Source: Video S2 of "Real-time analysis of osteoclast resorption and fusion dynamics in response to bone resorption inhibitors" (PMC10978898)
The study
The authors grow human osteoclasts from blood CD14+ monocytes, seed them on slices of bovine cortical bone, and film them with or without inhibitors of the collagenase cathepsin K to follow their movement, resorption and fusion.

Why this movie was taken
It gives examples of individual osteoclasts tracked over time, sorted by their resorption activity; the related supplementary figure says they are untreated. F-actin (SiR-actin, shown green) marks the cells and their sealing zone; rhodamine on the bone surface (red) marks collagen, and places where the labelled layer has been removed look black. Examples sit in separate panels on a black background and are not all visible at once; the left one is labelled "Single pit". Confocal, 10x objective, focus initially at the bone surface. Recordings ran 72 h with an image every 7 or 21 min; which interval applies here, and the span of each clip, are not stated. No clock or scale bar is seen in the frames checked.

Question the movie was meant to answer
How do the actin signal, the cell's position and the bone surface under it change over time in each example?

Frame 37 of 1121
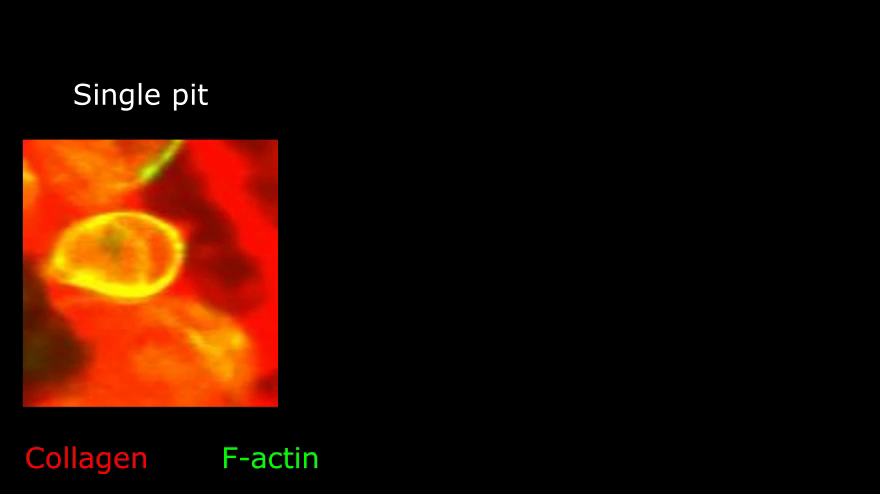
An osteoclast is a large, multinucleated cell, here fused from human blood monocytes, that dissolves bone beneath itself. It clamps onto the surface with a sealing zone, a belt of densely packed actin podosomes anchored by integrins. From other work, the ruffled border inside this belt secretes acid to dissolve mineral and cathepsin K to cut the exposed collagen, and a pit begins when actin appears in the centre of the ring as collagen is cleared from there outward (PMC5482982). Resorption can stay in place and dig a round pit, or advance sideways and carve a trench. This untreated example, classed as a single pit, shows how the sealing zone, cell position and collagen loss relate when no inhibitor slows collagen breakdown.

The central osteoclast is probably polarising for resorption: its F-actin forms a closed ring, thickest along one flank, with fainter actin bands inside. The ring follows most of the cell's outline, so a podosome belt at the cell edge cannot be told from a sealing zone in one image. Most of the enclosed surface still carries labelled collagen, but one small patch has dimmed, so erosion has probably just begun there; a still image cannot exclude local shadowing by the cell. Cells nearby show diffuse actin without a ring, suggesting they are not resorbing now, while a short actin-rich band borders one dark area. The large dark areas outside the ring may be earlier excavations or natural dips in the bone.

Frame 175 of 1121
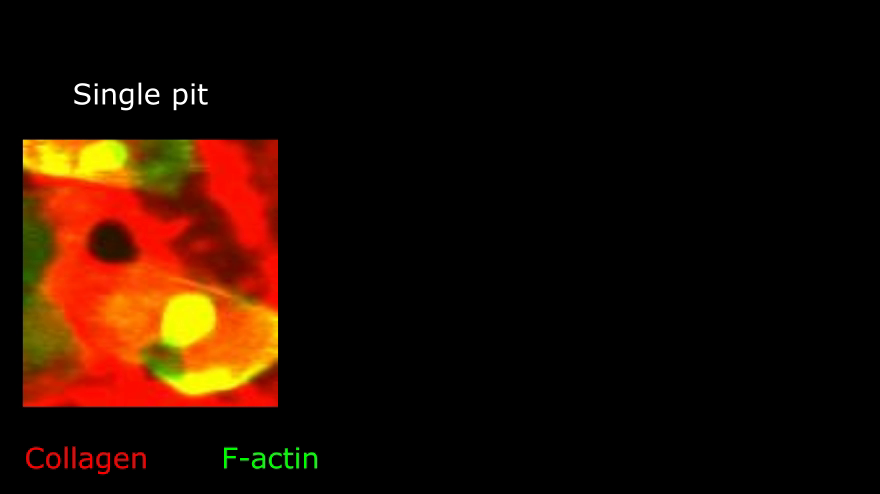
The osteoclast completes a short, stationary bout of resorption and then leaves. Its actin ring tightens and fills inward until compact actin lies over the spot that had begun to dim. Collagen loss then spreads outward from that spot, and it continues as the actin breaks up and moves to the pit's flanks. This order fits other work in which actin at the centre of the ring marks the ruffled border and collagen is cleared from the centre outward (PMC5482982). The cell then withdraws, exposing a round, dark pit that barely changes afterward while its surroundings keep their collagen, which confirms that the early dimming was real erosion. Removal stopped soon after departure, presumably because acid and cathepsin K act only within a sealed space, so no trench formed. The finished pit covers only about a seventh of the area inside the first ring, so that ring marked more of the cell than the resorbing site.

A second, irregular excavation appears nearby. Its collagen first dims unsteadily beneath a broad, low-actin osteoclast, then drops to pit level after a compact actin disc passes over it.

Another osteoclast now lies beside it, with a dense actin disc over still-labelled collagen and a thick actin edge. It may be preparing to resorb, but cells shift too much to tell whether it is the original one.

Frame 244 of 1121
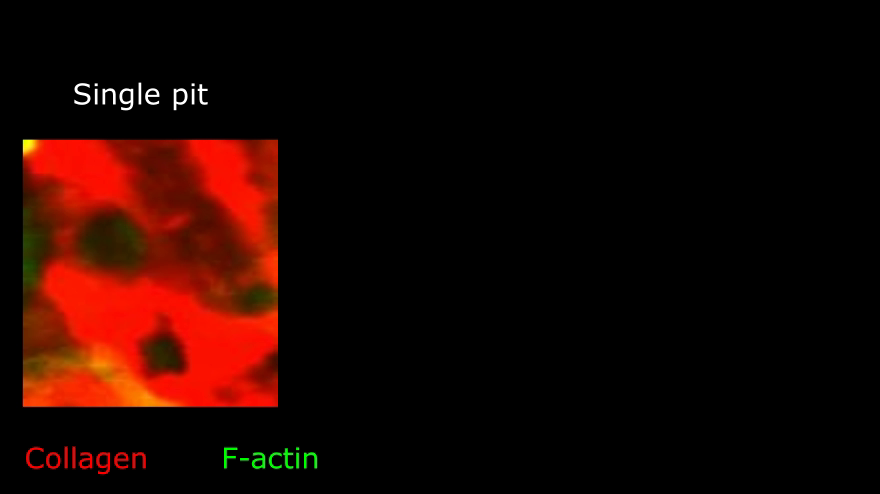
The osteoclast with the dense actin disc moves off, and the disc travels with it. Collagen under the disc's first positions is still labelled once exposed, so dense actin alone does not show that the bone below is being removed. The disc then comes to lie beside the older dark area, over bone that had kept its label, and when the cell shifts again a small dark hollow is left there. The hollow stays dark once exposed, so this was another brief resorption bout, supporting my suggestion that the cell was preparing to resorb. By now this cell has left the view.

The irregular excavation emerges from under this cell about a sixth wider than before and then keeps its outline, even when another osteoclast sweeps a thick actin edge across it late in the interval. The original round pit stays sharp for most of the interval, so erosion does not continue without an osteoclast. The round pit's late, blurred widening may be only a low-actin cell overlying it, or defocus, since similar widening reversed earlier.

The cell that swept across the irregular pit now lies beside it with fine actin strands, without a visible sealing zone.

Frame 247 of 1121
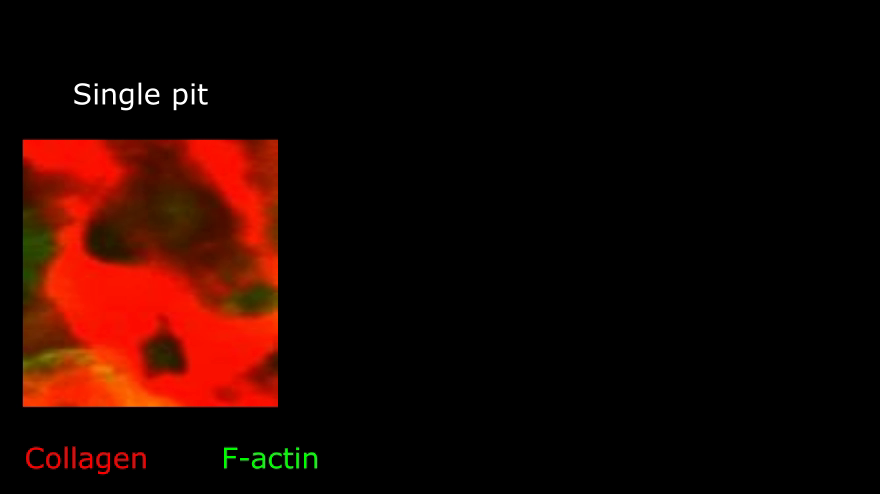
A low-actin cell has probably shifted from over the round pit toward the older dark area, covering the bone between them. Collagen signal returns along the pit's outer and lower margin, while the ridge on its other side dims beneath a broad patch with faint diffuse actin. Osteoclasts cannot restore a stripped, labelled surface, so the regained signal means that part of the pit's widening was shading by a cell or defocus, as I suspected. The newly dimmed ridge should be read as cautiously: it has no actin ring or dense patch, and it changed within three frames, so a cell lying over it is likelier than fresh erosion.

The exposed irregular excavation keeps its outline, again with no spread of collagen loss. The neighbouring cell shows its curved actin strands more distinctly, but they form no closed ring, so it gives no sign of a sealing zone. The intensely actin-rich spot at the far corner has gone, probably because that cell moved out of view.

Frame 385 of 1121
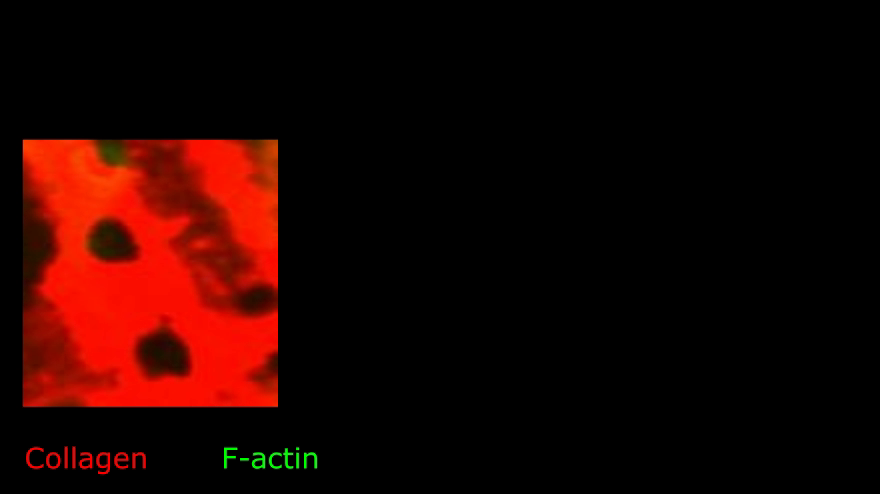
Osteoclasts repeatedly visit the irregular excavation, but only the first visit is followed by clear collagen loss. The cell with actin strands, or another, spreads over it with a faint actin arc around the cavity, and F-actin fills the cavity. Once exposed, the excavation is roughly half again as large as before and darker inside. The round pit beside it does not change size, so a focus shift cannot explain this; a renewed bout of resorption has enlarged the older pit.

Later, an elongated osteoclast stretches over the same excavation, and then a broad cell, perhaps the same one, covers it with compact actin spots that move into the cavity and to its margin. That cell retracts, its thick actin edge sweeping across the cavity, and leaves the pit at most slightly larger, with no new pit under the spots. The spots may have been short-lived or abandoned attachments, again showing that dense actin alone does not prove collagen removal.

The round pit and the ridge beside it regain their earlier outlines, confirming that their dimming was reversible. At the end, actin has faded from the lateral dark areas, probably because cells left. Beyond the round pit another osteoclast forms a faint, ring-shaped actin band, and collagen disappears beside it over bone that was fully labelled before, so it has probably begun a new pit.

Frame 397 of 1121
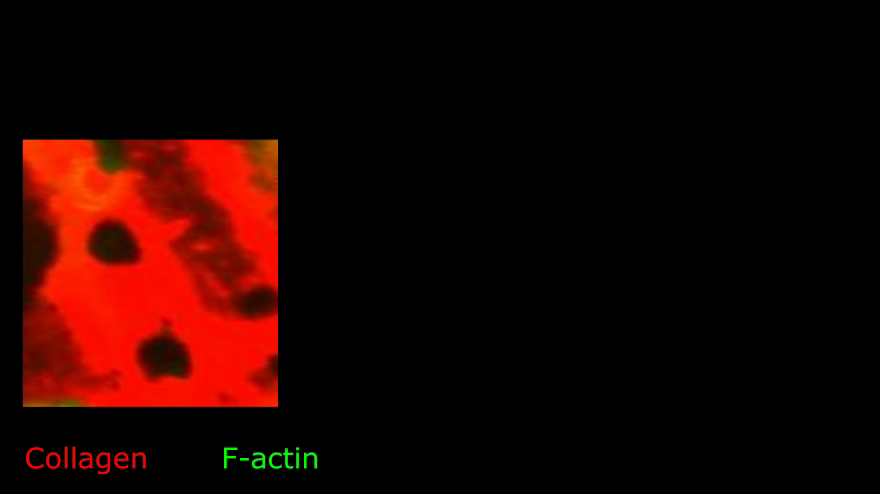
The osteoclast beyond the round pit is resorbing. Its faint arcs form a closed actin ring that strengthens slightly and moves toward the round pit, enclosing still-labelled bone and the edge of a low-collagen area. That area keeps growing in the direction the ring moves, by about a third over this short interval, and it occupies bone that carried label earlier. Faint actin and strong collagen loss therefore go together here, the opposite of the dense discs that left collagen intact. The ring is probably the sealing zone of a new excavation, advancing sideways as it goes. The patch that stands out beside the ring carries no more actin than the ring itself; it shows up because the collagen beneath it is gone. The view cuts the excavation off, so its full size is unknown.

The round and irregular pits keep their outlines, leaving no sign of renewed digging. At the near margin beyond the irregular pit, a thin actin-rich edge appears, briefly strengthens and then weakens, probably another osteoclast's border extending into view and partly withdrawing. No collagen loss follows it.

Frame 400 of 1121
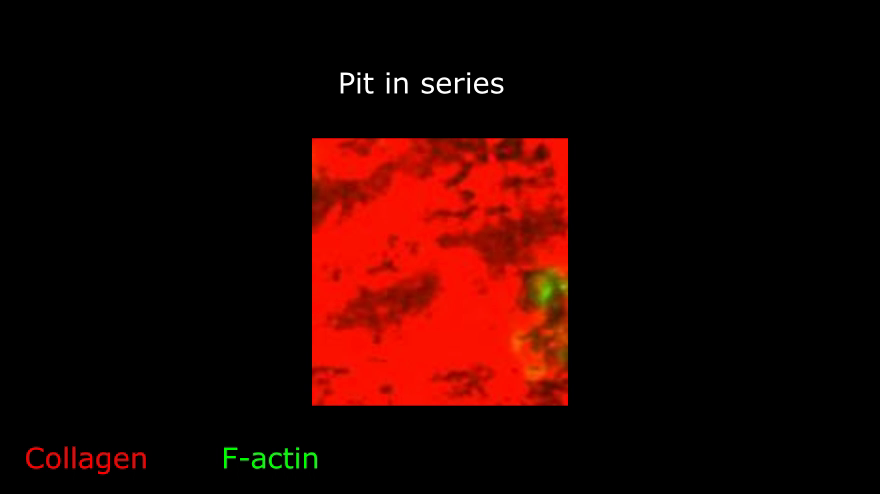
This is a different osteoclast in another field of bone, so nothing here continues from the single-pit example. The label, pit in series, describes an osteoclast that digs a pit, releases its grip, moves and digs again, in contrast to a trench, where resorption continues while the cell advances.

An osteoclast at the margin of this field holds a compact, F-actin-rich patch, and a second actin area beside it has a brighter curved edge. These could be two parts of one cell or two neighbours, since the view cuts them off. Within one frame the compact patch shifts slightly outward and low-collagen surface appears along the flank it leaves, while the second area's actin breaks into patches along its edge. The patch may have been eroding that spot, but shading by the cell remains possible until the bone is clearly exposed.

The streaky dim areas elsewhere carry no obvious actin and keep their outlines, so they are probably natural or preparation-related surface relief rather than active resorption.

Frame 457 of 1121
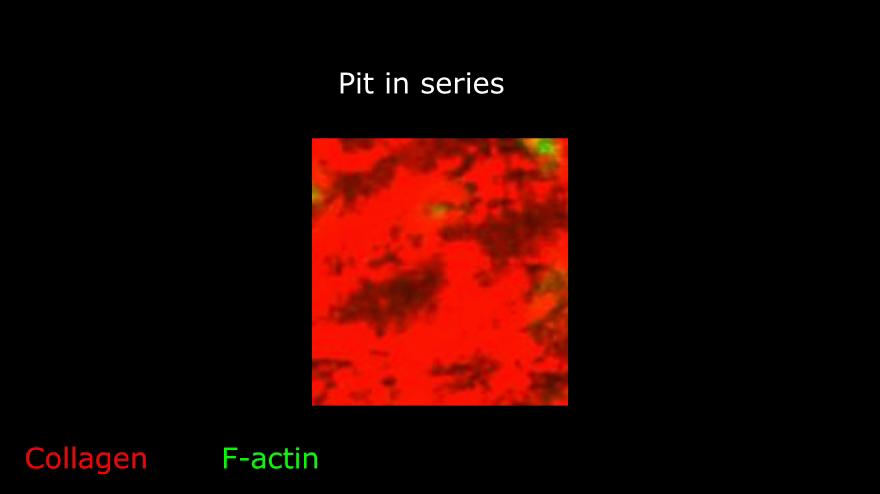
The osteoclasts here are mostly moving and re-forming their contacts, and no clear new pit is left behind. The compact actin patch at the margin disperses as actin appears along the neighbouring edge, then briefly concentrates farther along it before becoming diffuse. Most collagen signal returns where the first patch sat, so the dimming there was largely cell shading. Low collagen persists beside the second area, but it was already there at the start.

A low-actin cell probably enters from the opposite side and crosses toward the central streak. The shadow moves with it and collagen signal recovers behind, showing passage without digging; the streak's present darkening may be the same cell lying over it.

Another compact actin patch strengthens and persists at the far corner, while a small actin spot appears on still-labelled collagen between the streaks and soon drifts toward the central streak. Both are probably podosome-rich contacts, but neither forms a visible ring, so it is too early to call them resorption sites.

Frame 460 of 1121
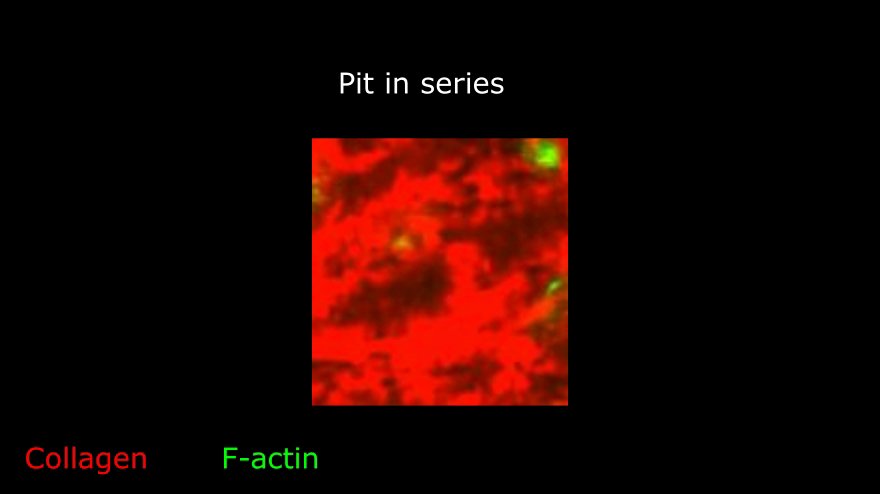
The small actin spot between the streaks keeps migrating. It moves quickly toward the central streak over these few frames, and the bone it leaves keeps most of its collagen label. Such a compact, mobile cluster without a ring is more likely a small cell, or one adhesive contact of a larger low-actin osteoclast, than a sealing zone, which would need to hold its place long enough to acidify the bone beneath it.

The osteoclast at the far corner gathers more F-actin into its patch, which extends slightly farther into view. At the side margin, diffuse actin condenses into a small, bright focus. Both cells are probably assembling or strengthening podosome contacts, but neither shows a closed ring or a new pit.

Collagen signal also dims around many streaks at once, including places without actin, so a focus change or overlying low-actin cells is likelier than simultaneous erosion.

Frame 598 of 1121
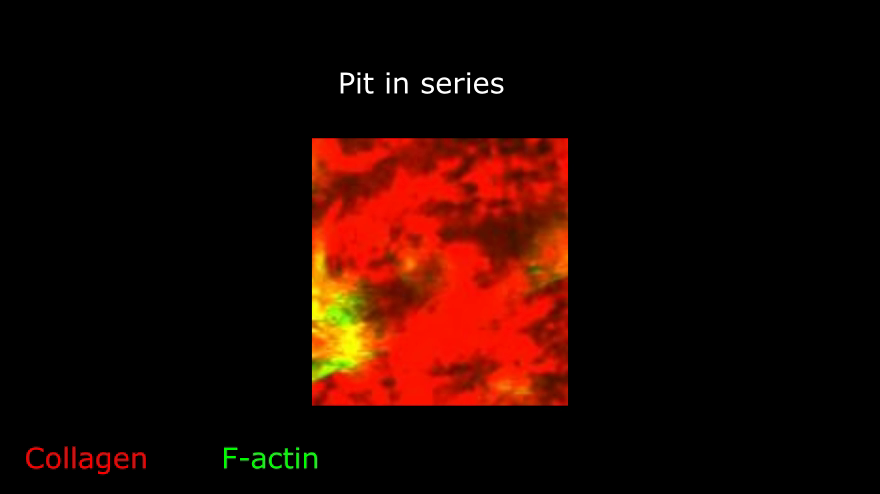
A large osteoclast moves in from the side margin and spreads toward the central streak, but it is still exploring rather than visibly excavating. It advances and withdraws more than once: its actin-rich border first rounds forward, then draws into concave arcs between anchored points, and a dense actin protrusion reaches the streak. Such arcs suggest a tensed cell edge pulled between adhesions. The cell then pulls back almost to the margin and spreads again as broader, ragged actin patches. Earlier it builds one small closed actin ring for only a few frames, and the collagen beneath stays fully labelled, so a ring that does not last leaves no pit. Collagen signal remains strong under most of the cell, though the view cuts it off.

The small actin spot reaches the streak; similar spots then appear inside it, on bone beyond it and back at its end. The streak does not enlarge, which favours small wandering cells, perhaps unfused precursors.

A rounded cell with faint peripheral actin appears near the opposite margin and shifts outward. The far-corner patch fades without a clear new pit, so it was probably a temporary contact. Collagen signal recovers around many streaks, confirming that their dimming was not erosion.

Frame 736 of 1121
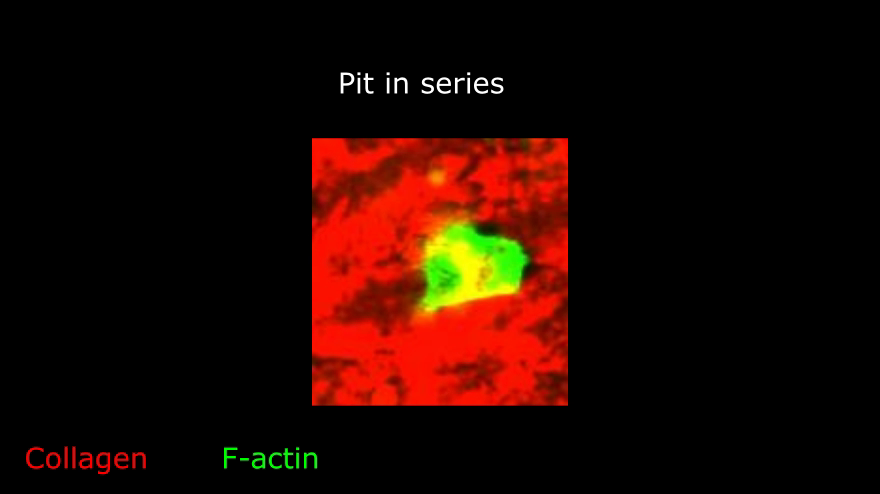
The osteoclast switches from exploring to resorbing, and does so at three separate sites in turn. It first pulls its edge into pointed, tensed protrusions, spreads across the bone, then detaches its rear and contracts into a compact body at the end of the central streak. There F-actin packs into a dense disc, and the collagen beneath it is lost.

A second disc then forms farther along and collagen disappears under it too, while the first site stays low in collagen with patchier actin. As the cell shifts again, a dark hollow, deeper than the natural streaks, is uncovered where the second disc sat. A third disc then forms on the opposite flank and the bone beneath it also loses its collagen. The bone between the sites keeps its full label under equally dense actin, so the losses are erosion and not shading by the cell. When the rear briefly draws in, a dark rim of the first pit is exposed, confirming it.

The cell leaves labelled collagen between its pits instead of carving a trench. Discs at two sites overlap in time, so it does not wait to take one contact fully apart before starting the next. From other work, dense actin over an eroding site includes the ruffled border as well as the sealing zone (PMC5482982).

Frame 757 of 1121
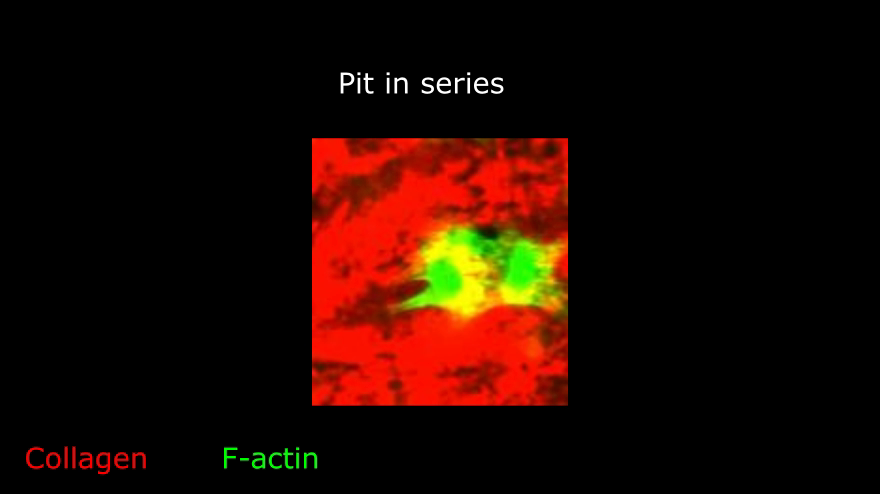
The osteoclast stays over its resorption sites and stretches between them, keeping two dense actin discs at once. The disc next to the central streak lies over the first pit, where it fills in and grows more uniform, while actin on the far flank condenses from a broad edge into an oval over the third. Labelled bone persists beneath the actin between them, consistent with two local contacts rather than one advancing trench. Collagen under both is already as low as in exposed pits and falls no further, so the movie cannot say whether either disc is still digging. The one on the first pit may be a renewed bout below the labelled layer, or actin simply lining the older cavity.

The cell also pulls a pointed protrusion into the streak, bows its lower margin inward and frays outward past the far disc, suggesting tension between adhesions before it moves or spreads. A dark spot on that flank shifts with the cell edge and then vanishes, so it was probably shading.

The dark hollow over the second site keeps its place throughout; late thinning of the nearby actin reveals more low-collagen surface beside it. The three pits remain separate.

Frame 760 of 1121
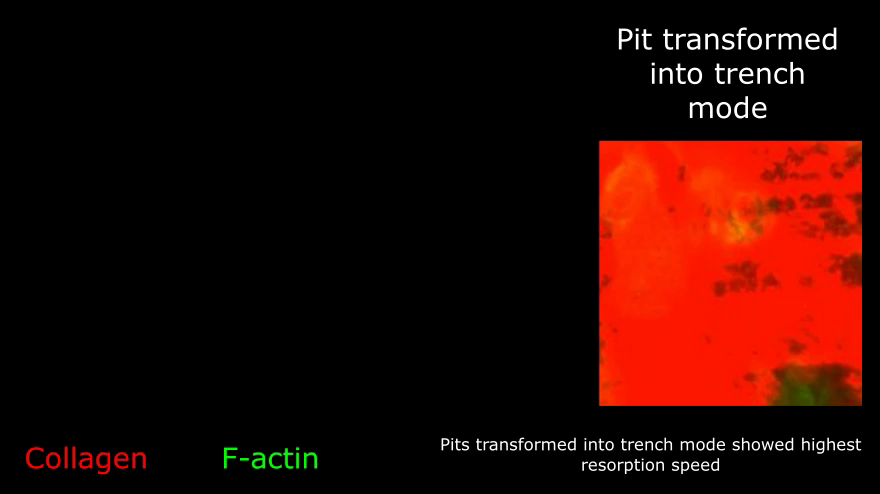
This is another osteoclast example on fresh bone. It shows resorption that starts as a stationary pit and then becomes a trench, which the caption says was the fastest kind. From other work, a trenching osteoclast keeps only the leading edge of its sealing zone on the bone surface while the rest lines the cavity wall, so it erodes sideways as it moves (PMC5482982), and this mode depends on high levels of active cathepsin K (PMC7460581).

No excavation of that kind is evident yet. One cell has gathered modest F-actin beside the streaks, with an uneven, faintly curved pattern, while a larger elongated cell near the margin has only diffuse actin and a slightly brighter rim. Collagen remains strong under both, so they are probably attached or exploring without a mature sealing zone. At the far corner, diffuse actin overlies a low-collagen area, either an earlier excavation or a natural hollow.

The pits-in-series clip ended with actin still over the first and third sites, but three separate low-collagen pits were already distinct, with labelled bone left between them.

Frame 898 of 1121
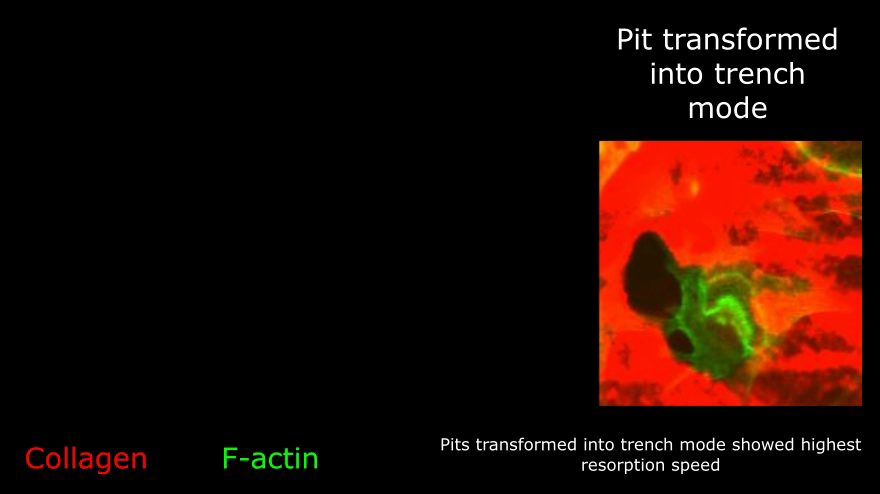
The osteoclast has gone from digging a pit to carving a trench. An oval of bone loses its collagen label inside a ring of actin where the elongated cell lay, so that cell began resorbing soon after my last note. F-actin lines the cavity, then packs densely against one flank. The cell pushes out through that side, and the first pit empties and keeps its outline. While the pit forms, actin strands join the cell to the neighbour beside the streaks; the link thins and is lost as the cell moves off, so this contact did not end in visible fusion.

Unlike the pits-in-series cell, this one leaves low-collagen bone continuous with the pit, and the cleared area grows without a pause, almost fourfold between the first push out of the pit and the end of the interval. A dense actin crescent leads, first away from the pit and then sideways toward the streaks, while dimmer actin covers the eroded surface behind. In other work, such crescents combine the ruffled border and the rear of the sealing zone, which face the cavity wall, while the front of the sealing zone lies ahead on the bone (PMC5482982). By the end the crescent has curved and a fainter arc lies outside it, which fits that front part. A gap opens in the rear of the cell over bone already cleared.

Small rounded cells wander past without leaving pits, and another osteoclast's actin edge enters at the far corner.

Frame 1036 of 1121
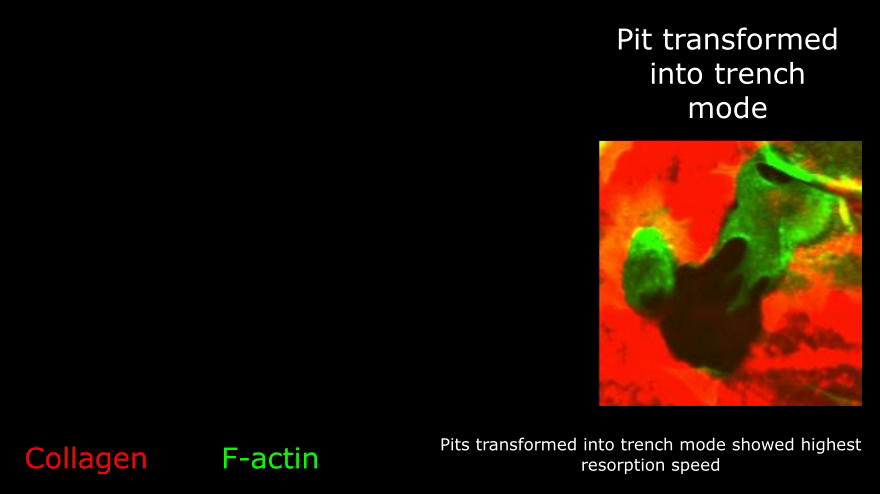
The osteoclast keeps resorbing as it moves, now turning the trench away from the streaks toward the osteoclast at the far corner. The cleared area roughly doubles at a steady pace. The actin crescent stays at the front with the outer arc always just ahead of it, so the sealing zone is probably displaced continuously, as reported for other trenching osteoclasts, which show no break in it (PMC5482982). The rear retracts on thin actin strands, probably adhesions that release late, and uncovers a dark floor continuous with the first pit, confirming a true trench.

On meeting the corner osteoclast, the front flattens against its thick actin edge, then actin strengthens on one flank, perhaps redirecting the cell. A dark gap still partly separates them, and fusion isn't evident.

Small cells with thin actin outlines cross the stripped floor, and some carry bright signal in the collagen channel. They move within a few frames, so this is not regained bone collagen; the cells have probably taken up labelled fragments or free dye.

Another actin-rich cell arrives at the first pit and settles inside; the pit has not clearly enlarged, so it may only be occupying the cavity.

